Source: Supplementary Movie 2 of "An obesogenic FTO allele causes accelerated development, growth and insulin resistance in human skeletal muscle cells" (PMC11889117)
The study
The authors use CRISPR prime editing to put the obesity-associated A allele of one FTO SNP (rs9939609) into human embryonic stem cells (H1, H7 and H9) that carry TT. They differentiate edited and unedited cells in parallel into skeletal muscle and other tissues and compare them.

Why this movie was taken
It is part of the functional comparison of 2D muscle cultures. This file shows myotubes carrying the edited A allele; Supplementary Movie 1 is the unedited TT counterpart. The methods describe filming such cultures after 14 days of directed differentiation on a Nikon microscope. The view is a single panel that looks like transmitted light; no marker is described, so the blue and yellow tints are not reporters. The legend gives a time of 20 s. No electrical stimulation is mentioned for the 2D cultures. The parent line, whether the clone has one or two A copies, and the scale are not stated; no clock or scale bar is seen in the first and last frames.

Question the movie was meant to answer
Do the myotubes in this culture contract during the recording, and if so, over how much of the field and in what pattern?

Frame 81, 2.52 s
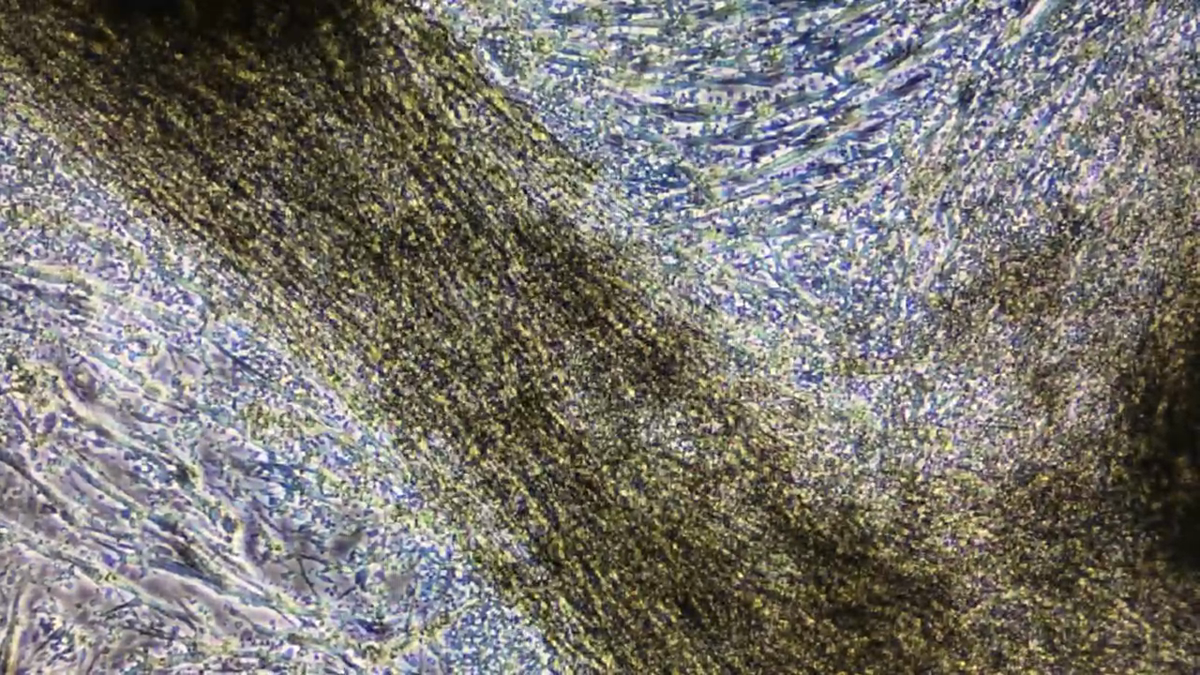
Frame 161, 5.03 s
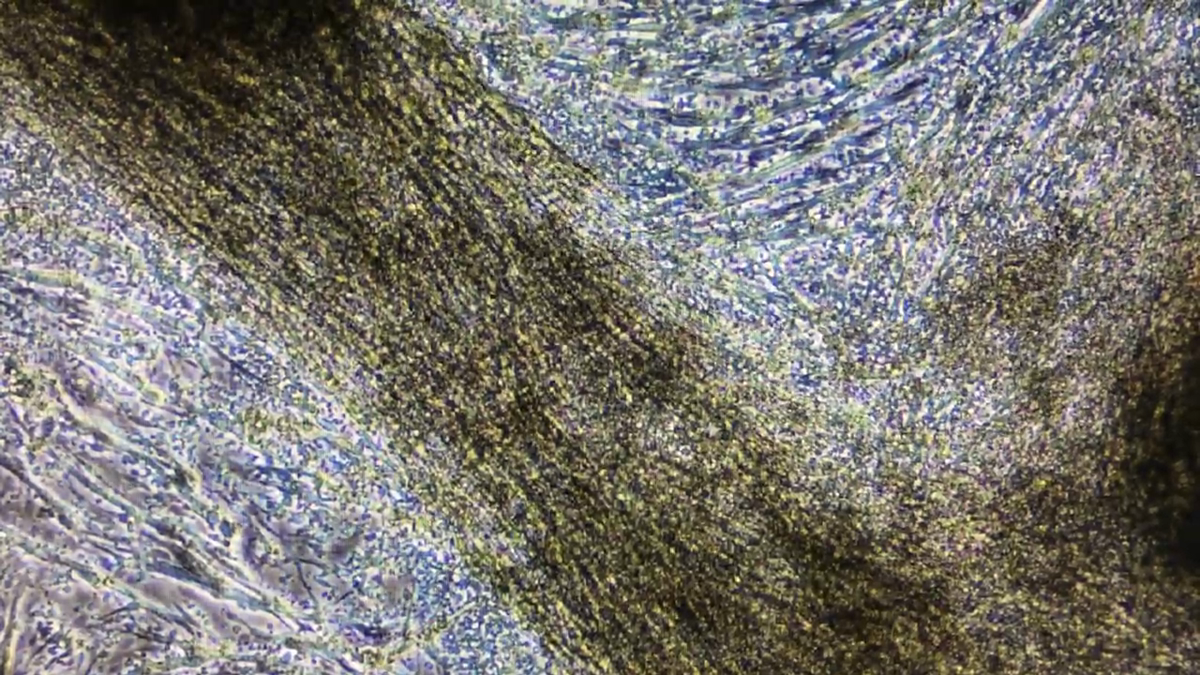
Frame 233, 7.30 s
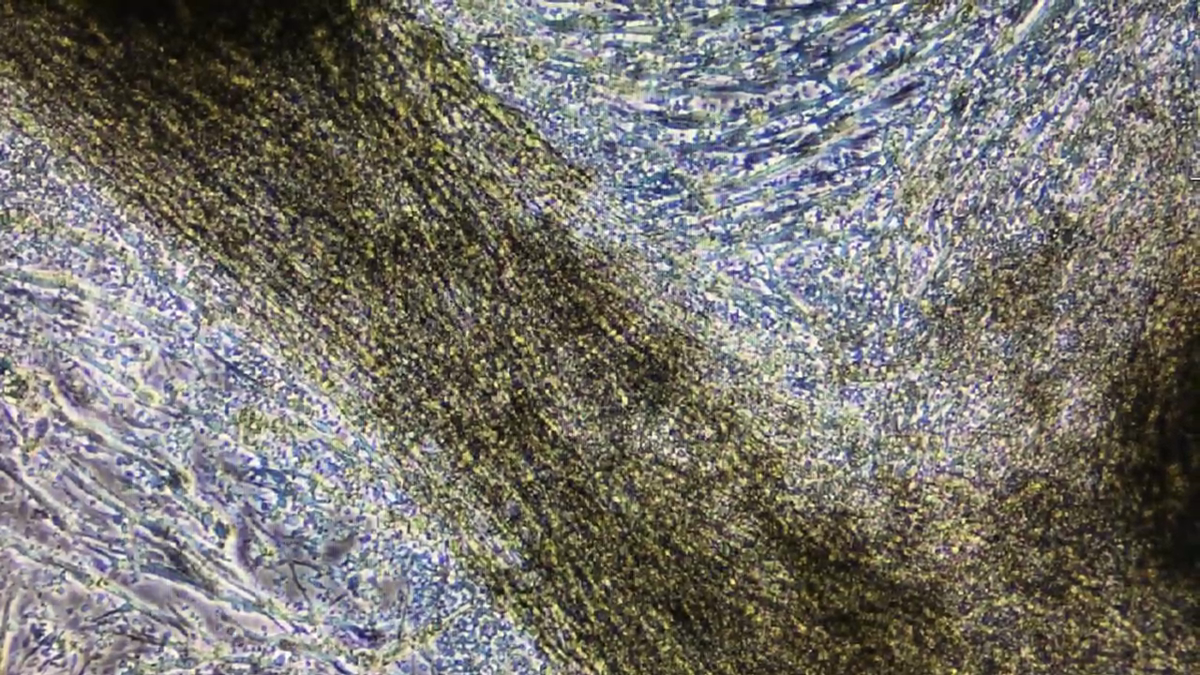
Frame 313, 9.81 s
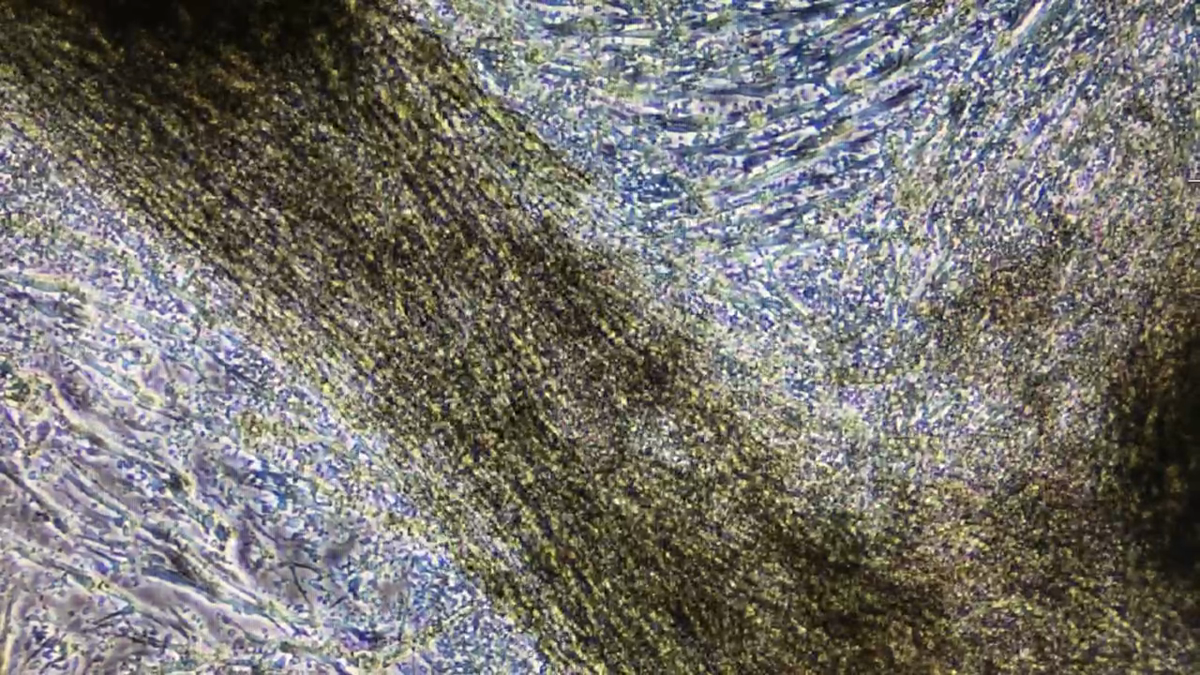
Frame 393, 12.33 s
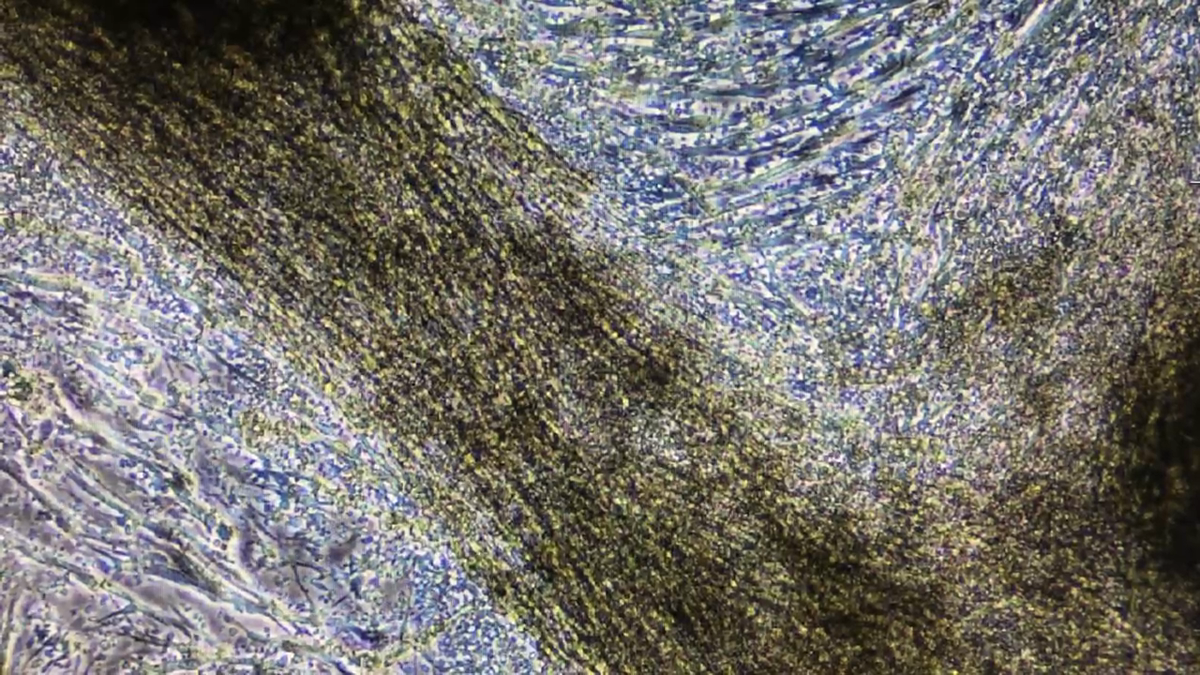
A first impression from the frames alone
Each bundle twitch has two phases: a pull toward the dark mass, then a swing past rest toward the far end. Seen: in all three twitches the myotubes slide toward the mass, pass their starting position and swing a third to a half as far the other way, most strongly at the far end. Established: small, soft tissue attached in medium is normally strongly damped, so free recoil past rest is not expected. Inference: a second set of fibres toward the far end shortens later or relaxes later, so one twitch may be a two-step tug between serial segments of the bundle. The repetition in three events argues against chance.

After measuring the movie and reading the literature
Muscle bundle twitches swing back past rest
In one dish of lab-grown human muscle, all three twitches of a thick bundle first pull it one way and then carry it back past its resting place while tissue beyond its far end shortens below resting length, which looks like a two-step tug, although active force there was not tested.

What cannot be settled comes first: these data hold no calcium signal, force reading, contraction block or passive release, so active force at the far end is untested.

The reader saw a thick bundle slide toward a dark mass, return and swing beyond rest. The camera drifts by an amount like the twitch, so I registered every decoded frame to background cells. The swing is real: in 3 of 3 bundle twitches, and all seven patches each time, the bundle moves 8-15 px toward the mass and then 4-9 px past rest about half a second later, against noise of 0.03-0.21 px. The far end swings most, at 0.72-0.94 of its pull, more than the reader estimated. Three solo twitches of the neighbouring sheet, tracked identically, have one phase and leave the bundle centre almost still.

Why past rest? Free recoil fits poorly. No second swing of the expected size follows in the two twitches where it can be tested, and the lower bundle is stretched during the overshoot. Just beyond the far end, tissue is first stretched and then becomes 3.1-3.2% shorter than at rest in 3 of 3. Tissue on that zone's other side reaches its furthest left 0.07, 0.19 and 0.19 s after the bundle's peak, while the bundle rushes right. Two sides closing on one zone suggest local contraction, as the reader proposed.

Some measurements weaken this. Motion onset also spreads outward, reaching the far side 0.13-0.19 s late, so a passive lag could make part of the convergence. The lag is not constant. The return axis turns clearly in 15 of 21 tracks, but only 3-9 degrees in the far patch. In twitch 1 the lower-bundle stretch is no greater in the overshoot than in the pull. I put an active late zone at about 0.65, and cannot tell late onset from simultaneous onset with slow relaxation. Calcium imaging at both ends, and passive release with contraction blocked, would decide.

The paper reports percent contractile myotubes and shows a still of this field (Fig. 2c). No other movie could test the pattern, and nothing here bears on the FTO allele. The nearest paper opened describes early shortening then rebound stretch in hearts with delayed activation (PMC10716988). A limited search found no report in spontaneous human skeletal culture. It is a modest new case of a known kind, from one field.

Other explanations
1. Passive viscoelastic lag or recoil (about 0.15). For: onset spreads outward in 3 of 3; sign reverses after release; the lower right could be compressed by the returning bundle; the far patch turns only 3-9 degrees. Against: one lobe without the 1.4-6 px second crossing that a ratio of 0.3-0.7 predicts (2 of 3 testable); the lower bundle is stretched, not compressed, in the overshoot; established knowledge that small soft tissue in medium is strongly damped, so a lag alone should not carry it past rest. The decisive passive release test cannot be run.

2. Both zones activated together, the far one weaker or slower to relax (about 0.3; included in the 0.65). For: the far zone is stretched first, as an overpowered active segment would be. Motion alone cannot separate this from late onset.

3. The upper-right sheet is the puller (about 0.05). For: right-hand tissue jumps right by 3.1-3.6 px, fastest at 0.69, 8.62 and 19.31 s, and may contribute. Against: in 3 of 3 solo sheet twitches bundle-centre patches move less than 1 px; the bundle's upper edge beside the sheet moves somewhat more.

4. Tilt, focus, out-of-plane motion or lost tone near the mass (about 0.13). For: patch matching falls to 0.55-0.8 and the first puller is partly out of view. Against: tone loss alone does not bring x=1020 left while the bundle goes right.

5. Drift or splicing (below 0.02): registered; the twitches differ in size and timing.

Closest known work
Nearest opened: PMC10716988 (keyword passages read). In hearts with delayed wall activation, the earlier-activated wall shortens early and then undergoes systolic rebound stretch. Same: early shortening followed by a later opposite motion. Differs: cardiac, clinical strain and modelling with known electrical delay. Left as new: measured two-step displacement and a late-shortening zone in spontaneous human skeletal culture, 3 of 3 twitches in one field.

PMC4672046 (keyword passages read): human stem-cell cultures with spontaneously twitching myotubes and co-differentiated neurons forming working end plates. No two-phase motion in the passages read.

Not opened, search openings only: PMC5760720, PMC7712960, PMC9189389 (contracting stem-cell myotubes); PMC6597731, PMC4821266 (sarcomere non-uniformity); PMC7127912 (biohybrid actuator).

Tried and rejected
Raw tracking without stabilisation was rejected because drift rivals the twitch. A reference at 0.31 s for twitch 1 lay inside its onset; values were recomputed against later rest. The sheet as sole puller was rejected by its solo twitches. A stable 0.1-0.2 s lag, claimed in my first draft, is withdrawn: 0.07, 0.19, 0.19 s. The sheet is an imperfect control, being smaller in motion and probably more firmly attached. Movie 1 and the organoids could not test overshoot. Checks failed or printed nothing; arrays saved by a check were used. Nothing can be credited to genotype.

